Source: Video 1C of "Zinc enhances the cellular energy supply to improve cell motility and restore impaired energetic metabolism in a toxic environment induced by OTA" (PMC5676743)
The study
The authors treat human embryonic kidney HEK293 cells with zinc sulphate (50 µM), the toxin ochratoxin A (OTA, 25 µM), both together, or neither, for 24 h, and compare cell movement, shape, viability and energy metabolism.

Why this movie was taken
It is one of four recordings (1A to 1D) of live, unfixed cells. The caption does not name the treatment; from the usual order of groups (control, zinc, OTA, OTA + zinc) this is probably OTA alone, but that is not certain. Imaging is label-free digital holographic microscopy (HoloMonitor M3, 633 nm laser, 20x), shown as a single tilted 3D view. Colour and relief report cell height (optical thickness), from blue (0 µm) through yellow to red (14.90 µm). The lateral scale bar spans 130.8 µm. There are 25 frames; the frame interval is not stated and no clock is printed.

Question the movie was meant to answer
How do the shape, height, attachment and movement of HEK293 cells behave over time under this treatment?

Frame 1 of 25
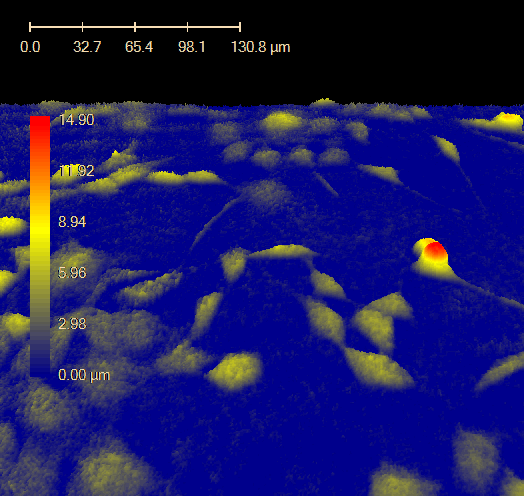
HEK293 cells are adherent human embryonic kidney cells. Integrin adhesions hold them to the dish, actin-driven protrusion spreads and moves them, and actomyosin tension in the cortex pulls them back toward a sphere. A cell's height therefore reports the balance between adhesion and contraction: spread cells are low, while cells entering mitosis, losing adhesion or dying round up and become tall. The hologram measures optical thickness, so dense contents can also raise the apparent height. If this is the OTA culture, the toxin is known from other work to inhibit protein synthesis and to cause oxidative and mitochondrial stress, which could weaken both adhesion and the ATP supply for movement.

At this point most of the cells are attached, and the culture is subconfluent, with bare substrate between groups. Many cells are flattened domes or spindles, roughly 3–7 µm high. Several spindles meet tip to tip in chains and an open arc, probably through cell–cell contacts, and some extend long, thin processes that may be protrusions or retraction fibres. One cell has rounded to near the top of the height scale beside a lower lobe, yet a tapering process still runs from its base along the dish. It could be in or just past mitosis, or starting to detach; a single frame cannot distinguish these, nor show motility.

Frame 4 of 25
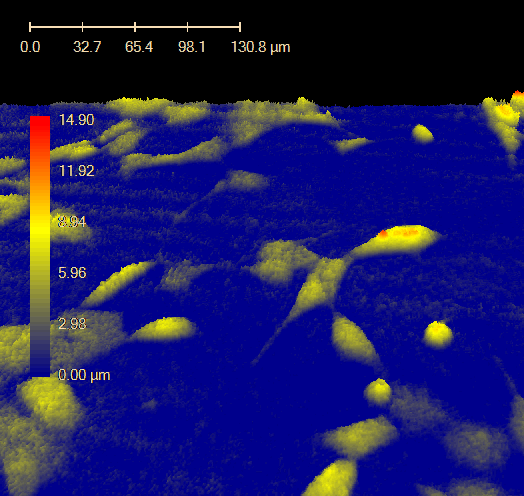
The cells are still motile and keep remodelling their adhesions. The open arc of spindles has broken up, and several of its cells have regrouped into a branched cluster joined by tapered ends. They shift by about a cell length and change outline between successive frames, so each interval is probably long, and individual identities are partly uncertain.

The tall rounded cell lowers step by step, tents out on processes and becomes a thick spindle touching a neighbour. This respreading makes the detachment suggested earlier unlikely and fits recovery after mitosis or a transient contraction, though no clear pair of daughters separates. A small body at its edge in the two intermediate frames could be a bleb or a fragment.

Other cells go the opposite way: a distant spindle appears to withdraw its long process and round up, and two smooth spheres without processes now sit near the cluster. They may be mitotic, dying or loosely settled cells, so they do not by themselves show toxicity.

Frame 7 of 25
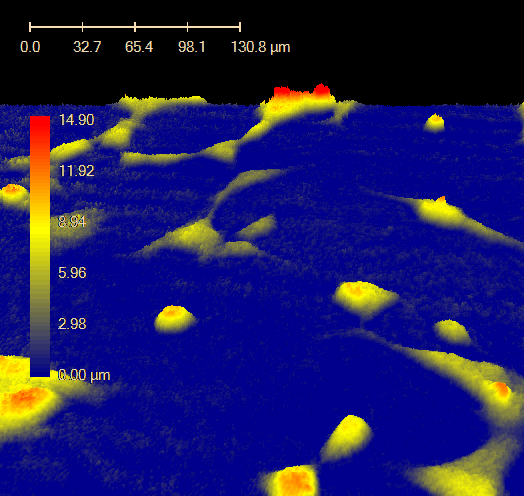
Cells in the branched cluster are letting go of one another, some contracting while their neighbours elongate. The central cell first draws in its long process, then loses its links and stands alone as a dome, about 9–10 µm high. Its thick partner swings free and stretches into a two-ended spindle, while the cell below lengthens toward the foreground group. Actomyosin tension probably outcompetes adhesion in the rounding cells, and protrusion and traction dominate in the spreading ones. A spindle near the foreground group apparently rounds within the last interval; mitotic entry and stress both remain possible. Many cells read taller at once in the last frame, and cells in the study's other recordings do so at the same frame number, so a shared measurement shift probably contributes. Lost processes still support real contraction.

One of the two spheres noted earlier elongates, then becomes a low dome, making death or passive settling less likely. Behind the old cluster, spindles meet in a new junction, so the culture still forms contacts, with no clear toxic collapse.

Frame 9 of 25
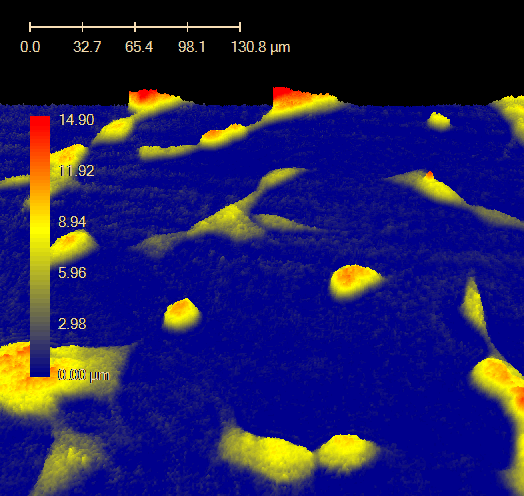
The cells on the near right are exchanging shapes: one contracts as its neighbour spreads. The long spindle draws its tail in stepwise until it ends as a thick lobe, about 9–11 µm high, against the tall body of its group. A thin strand toward the isolated central dome fades with it, probably a retraction fibre or tether giving way. The adjacent small dome meanwhile elongates into a spindle joined to that group. Loss of rear adhesion under actomyosin tension probably drives the first change, and protrusion toward a contact the second.

The left foreground group advances a broad, thin sheet onto bare substrate, which needs active actin assembly and new adhesions. Nearby, a tall cell flattens yet keeps its narrow link to its partner. The cluster behind stays joined, and its members stretch into longer arms.

The rounded cell beside the left group and the central dome remain tall without visible cleavage or fragmentation, so their fate is unresolved. Contraction so far looks local rather than culture-wide.

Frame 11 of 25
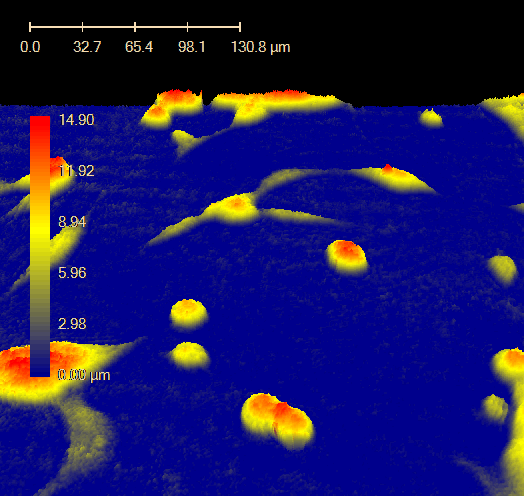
Contraction is now gaining ground among the foreground and isolated cells, while the network behind still extends. The linked foreground pair first stretches into a three-lobed chain, then collapses within one interval into a tight doublet about 11–13 µm high. Tension probably overcame its outer adhesions while cell–cell contact held. A cleft alone does not show division, since joined cells were already there. The left rounded cell briefly flattens to about 7–8 µm, then rounds again to about 10 µm as a second dome appears beside it. This looks like a mother cell giving two daughters, but the left cell keeps its full apparent volume, whereas the doublet has about a fifth less than the chain, roughly what the new dome contains. The chain's released end lobe is therefore the likelier source, though this is unproven.

The right-hand spindle loses its link and shortens into a low dome. The central dome withdraws its point and rises to about 13 µm, still without cleavage. The left group's sheet narrows toward a point as its body thickens.

By contrast, a spindle behind releases one neighbour and bridges to the cluster's thin arm. Motility and contact formation therefore persist, and toxicity is possible but not established.

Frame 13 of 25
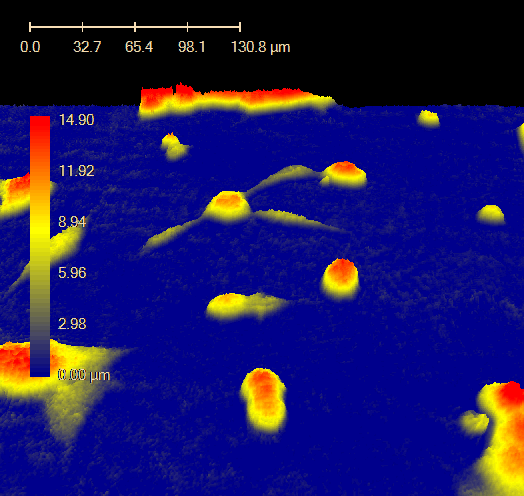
Contraction is now reaching the network behind, but it pulls cells together as well as rounding them. The bridging spindle draws in its tail and long front process and shortens into a dome about 12–13 µm high. Its body also moves stepwise toward the cluster's thin arm, ending beside that arm's tip. Tension along a surviving contact, with the rear released, probably explains this better than passive detachment. The cluster's hub becomes more domed while its long arms stay low. These arms probably belong to the spindle cells that joined it earlier, so they show neighbours staying spread rather than the hub keeping its own anchors. Heights step up at this frame in the study's other recordings too, so part of the rise is probably instrumental; the retracted processes are not. Farther back, a small cell loses its tether and compacts as the distant group closes into a taller ridge.

Adhesion can still recover: one of the paired domes meets its neighbour, flattens and sends out a thin process. The left group refashions its strap-like extension into a broad sheet, so protrusion there is renewed. The foreground doublet rotates and its cleft looks shallower, but a turning pair changes its outline, so this says nothing firm about division. The central dome remains unresolved.

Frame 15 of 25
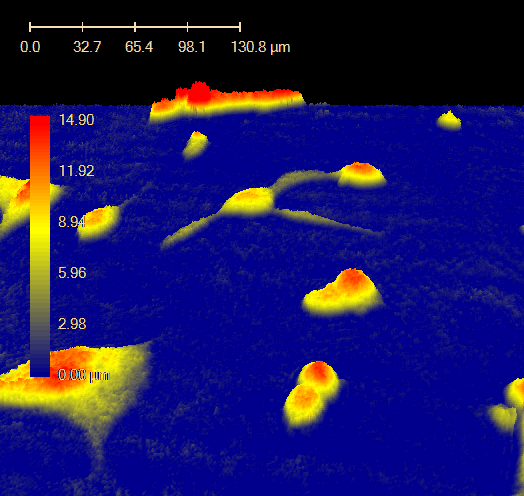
The isolated central dome and the flattened pair have closed on each other, showing that rounded cells here can still rejoin their neighbours. In the first interval the gap between their peaks roughly halves as a low bridge forms: the pair moves toward the dome, and the dome shifts back toward the pair relative to the drifting field. The pair then travels most of the remaining distance while the dome moves only with the field, and the bridge thickens into a compact mass with one tall lobe and a broader base. The pair's process probably made the first contact, and adhesion plus actomyosin pulling probably closed the gap, since the approach exceeds the field's drift. The dome stays about 12–13 µm high, so a dying cell being gathered up is not excluded.

The foreground doublet keeps turning and its cleft deepens again, so it still behaves as two adhering cells; an earlier division is neither shown nor needed.

The left spindle withdraws its front process and rounds, keeping a fine strand behind. The left group's lower sheet narrows to a tail while its upper sheet broadens. The network's hub broadens and lowers by only about 1 µm between its low neighbours, so its tension has eased slightly at most.

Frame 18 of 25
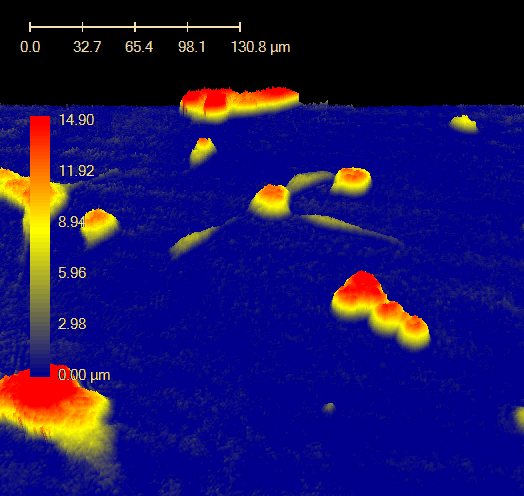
Rounded cells are now gathering into aggregates, so cell–cell adhesion is outlasting their grip on the dish. The foreground doublet crosses to the mass behind it, touches it, then swings round so the cells end as a row of lobes. Tethers too thin to resolve may pull it, but a loosely attached pair could also be rolled or carried. A small body left near its old site is probably a shed fragment. The mass had already drawn in its low foot before contact, and now reaches the top of the height scale, so the earlier respreading was short-lived.

The network's hub contracts to about 12 µm while its arms stay low and lose most of their visible continuity with it, leaving only a fine strand on one side. This supports the reading that they are neighbouring spindle cells rather than the hub's own processes.

The left foreground group extends a fine process, then withdraws it and narrows; its sudden height may include a phase-reconstruction error. Behind it, another group still sends out a thin process, so protrusion persists.

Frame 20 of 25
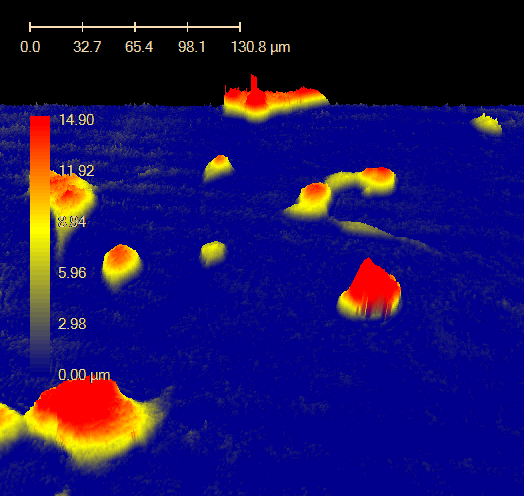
Aggregation has moved on to compaction. The row of lobes folds in on itself: the doublet's two lobes overlap beside the mass, then all merge into one steep body with no separate outlines. Cell–cell adhesion and cortical tension probably pull the cells together as their hold on the dish weakens, though cells stacked by rolling would look similar. Its peak is off the scale and streaked, so the exact height is unreliable, and fusion or death cannot be read from it.

The network's left arm withdraws its tail and then shortens into a small dome about 6–7 µm high, supporting the view that it was a separate spindle cell. The hub, still tall, regains a low foot, while the curved arm joins the rounded cell beyond and thickens. The right arm stays spread.

Motility persists in tall cells: the rounded cell beside the left group travels toward the foreground beyond the field's drift. The foreground group's broad front sheet spreads, then shortens as a side process appears.

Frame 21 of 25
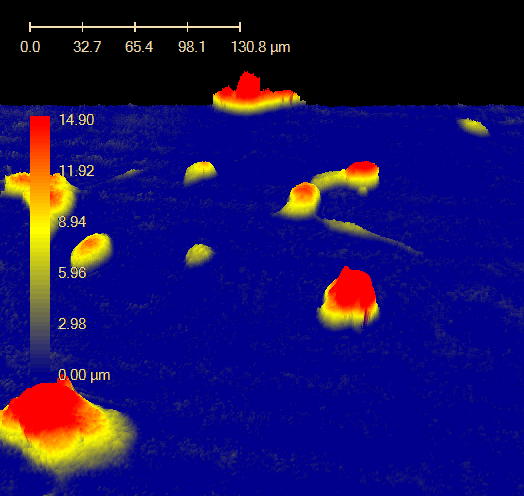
The foreground left group is still able to spread: its narrow side process gives way to a broad, low apron reaching onto bare substrate, while the centre stays off the scale. Actin assembly and new adhesions at the margin probably drive this, with tension still holding the bulk of the group tall. Such switching between narrow processes and sheets makes it unlikely that the group is dead or simply detaching as a whole.

The rounded cell behind it reverses course. It moves back toward the left group by more than the field's drift, loses its low foot and lengthens into an oval, so its earlier forward travel was not sustained migration. Weak anchorage with pulling by unseen tethers is also possible.

The compacted mass stays tall, without separate outlines or respreading, though its peak remains unreliable. In the network the hub keeps its low foot and the right arm stays flat, but the rounded partner beyond the curved arm steepens from about 12 µm to the top of the scale, probably by further contraction. Rounding and spreading therefore still coexist, sometimes in cells that touch.

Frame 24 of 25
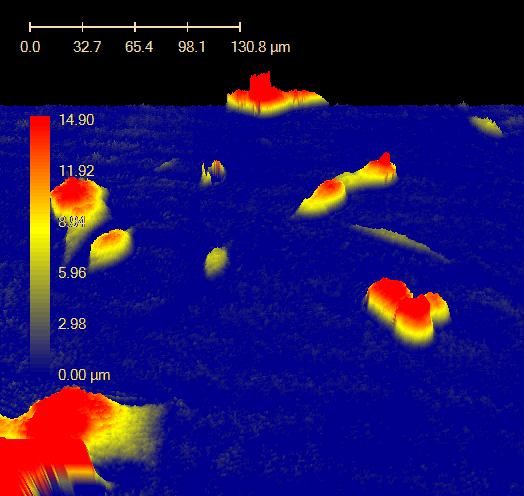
The compacted mass opens up again, so its aggregation is loose and reversible. It first splits into two peaks, then pulls out into a long lobe beside a doublet, and ends as three joined lobes. Probably five cells went in (the doublet, the flattened pair and the central dome), so three lobes do not point to division. Some cells are probably stacked or hidden within a lobe, and separation into lobes makes wholesale fusion unlikely. Cell–cell contacts probably hold while the cells roll or pull against one another on weak substrate anchors; none extends a visible foot.

Cells in the network lengthen without flattening. The hub stretches along its foot as the two align, yet its crest stays about 13 µm high, and its partner draws out into the thickening arm while its peak remains at the top of the scale. Adhesion at their bases and tension in their bodies therefore act together. The right arm stays spread but separates from the hub, confirming it as its own cell. The foreground group's apron becomes a broad side sheet, though its off-scale front is unreadable.

The small dome behind narrows and rises stepwise before its signal breaks up. Rounding is likely, but a phase error could produce the break-up, so death is not shown.

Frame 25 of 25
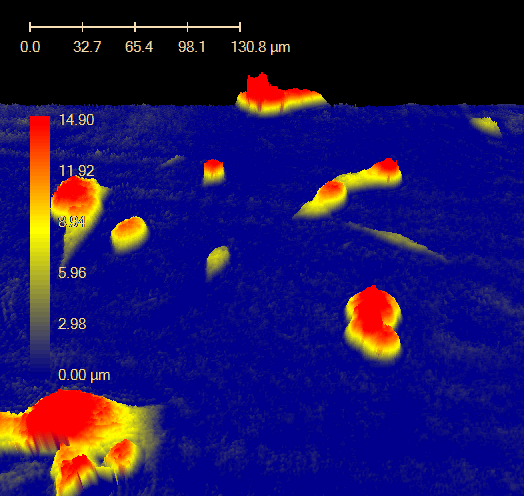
The cells in the loose aggregate draw together again, so its opening was brief. The three lobes swing into an overlapping stack with clefts still visible between them, and the whole cluster shifts sideways while its neighbours barely move. Cell–cell adhesion probably holds the cells together as they roll or pull on weak anchors; no foot spreads onto the dish.

The small dome behind, whose signal had broken up, is now one intact, steep cell about 14 µm high. The break-up was therefore probably a phase error, but the rounding is real; mitosis and stress both remain possible. The rounded cell near the left group moves away from it, loses its tapered foot and becomes a compact oval.

The hub and its partner stay stretched, tall and joined, and the right arm stays flat. The foreground group keeps its side sheet, and its off-scale front resolves into two steep lobes joined by a low bridge, probably rounded cells attached to the group, though streaks make their heights unreliable. The recording thus ends with nearly half of the cell-covered area above about 9 µm, against about 2% at the start, while other cells remain spread and motile. Toxicity could contribute, but this movie alone cannot show it.

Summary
HEK293 cells hold a shape set by competition: integrin adhesion and actin protrusion flatten them, actomyosin tension rounds them, and cell–cell contacts tie them together. Only frame numbers can time this movie. In frame 1 most cells are spread, roughly 3–7 µm high, many joined in chains. By frames 4–9 the chains regroup and individual cells exchange spread and rounded shapes. From frame 11 contraction gains ground: a foreground chain collapses into a doublet, and by frame 13 rounding reaches the network behind. In frames 13–15 a flattened pair and an isolated dome close on each other, so rounded cells can rejoin others. By frames 18–20 the doublet joins that mass and compacts off the scale; by frame 24 it opens into three lobes, and by frame 25 it restacks. Meanwhile the hub lengthens along a low foot but stays tall, and the foreground group renews its thin sheets. The cells therefore shift toward taller, clustered shapes while protrusion persists.

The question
The movie answers the question partly. Shape and height clearly shift: the share of cell-covered area above about 9 µm rises from about 2% in the first five frames to about 45% in the last five, while covered area shrinks. Some sudden steps (frames 7 and 13) occur in all four recordings and are probably instrumental, and saturation and phase errors distort single cells. The overall trend is not shared by all. Video 1A, probably the control, has transient tall cells (peak 20% at frame 9) but ends at about 4% with broad low sheets and more cover; 1B ends at about 2%; 1D reaches about 26%. Attachment appears weaker in rounded cells, as processes retract and the doublet rolls or is carried (frames 11–18), but new sheets and feet at frames 20–24 show that adhesion is not lost everywhere. Movement continues to the end, often back and forth. Speed cannot be measured without the frame interval, and cells leave the view, so survival cannot be judged. The contrast fits a toxin effect if 1C is OTA, but one field per unnamed treatment cannot prove it.

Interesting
First, the aggregate compacts, separates into lobes and restacks (frames 18–25), though probably five cells entered it and only three lobes emerge. Cell–cell adhesion may outlast substrate adhesion. N-cadherin drives aggregation of HEK293T-derived cells (PMC5936767), so it is a candidate. I am fairly sure of the reversibility, less of the cause. N-cadherin blocking or calcium removal, with membrane labelling and paxillin imaging, would test it.

Second, some domes stay tall over many frames without visible cleavage; the central one persists from about frame 7 until it is incorporated at frames 14–15. This could mean delayed mitosis, stress contraction or dying cells. In other cells, partial loss of adhesion alone triggers actomyosin rounding that resembles mitotic rounding (PMC10165398), so shape cannot separate them. A histone reporter with a caspase or membrane-integrity dye would.

Third, neighbours differ strikingly: the network's right arm stays flat while the hub beside it rounds, then lengthens without lowering (frames 15–25). Local differences in tension, adhesion or cell-cycle state could explain this. The contrast is clear, the cause a guess. Traction-force microscopy with a cell-cycle reporter, plus ROCK inhibition, would test it.

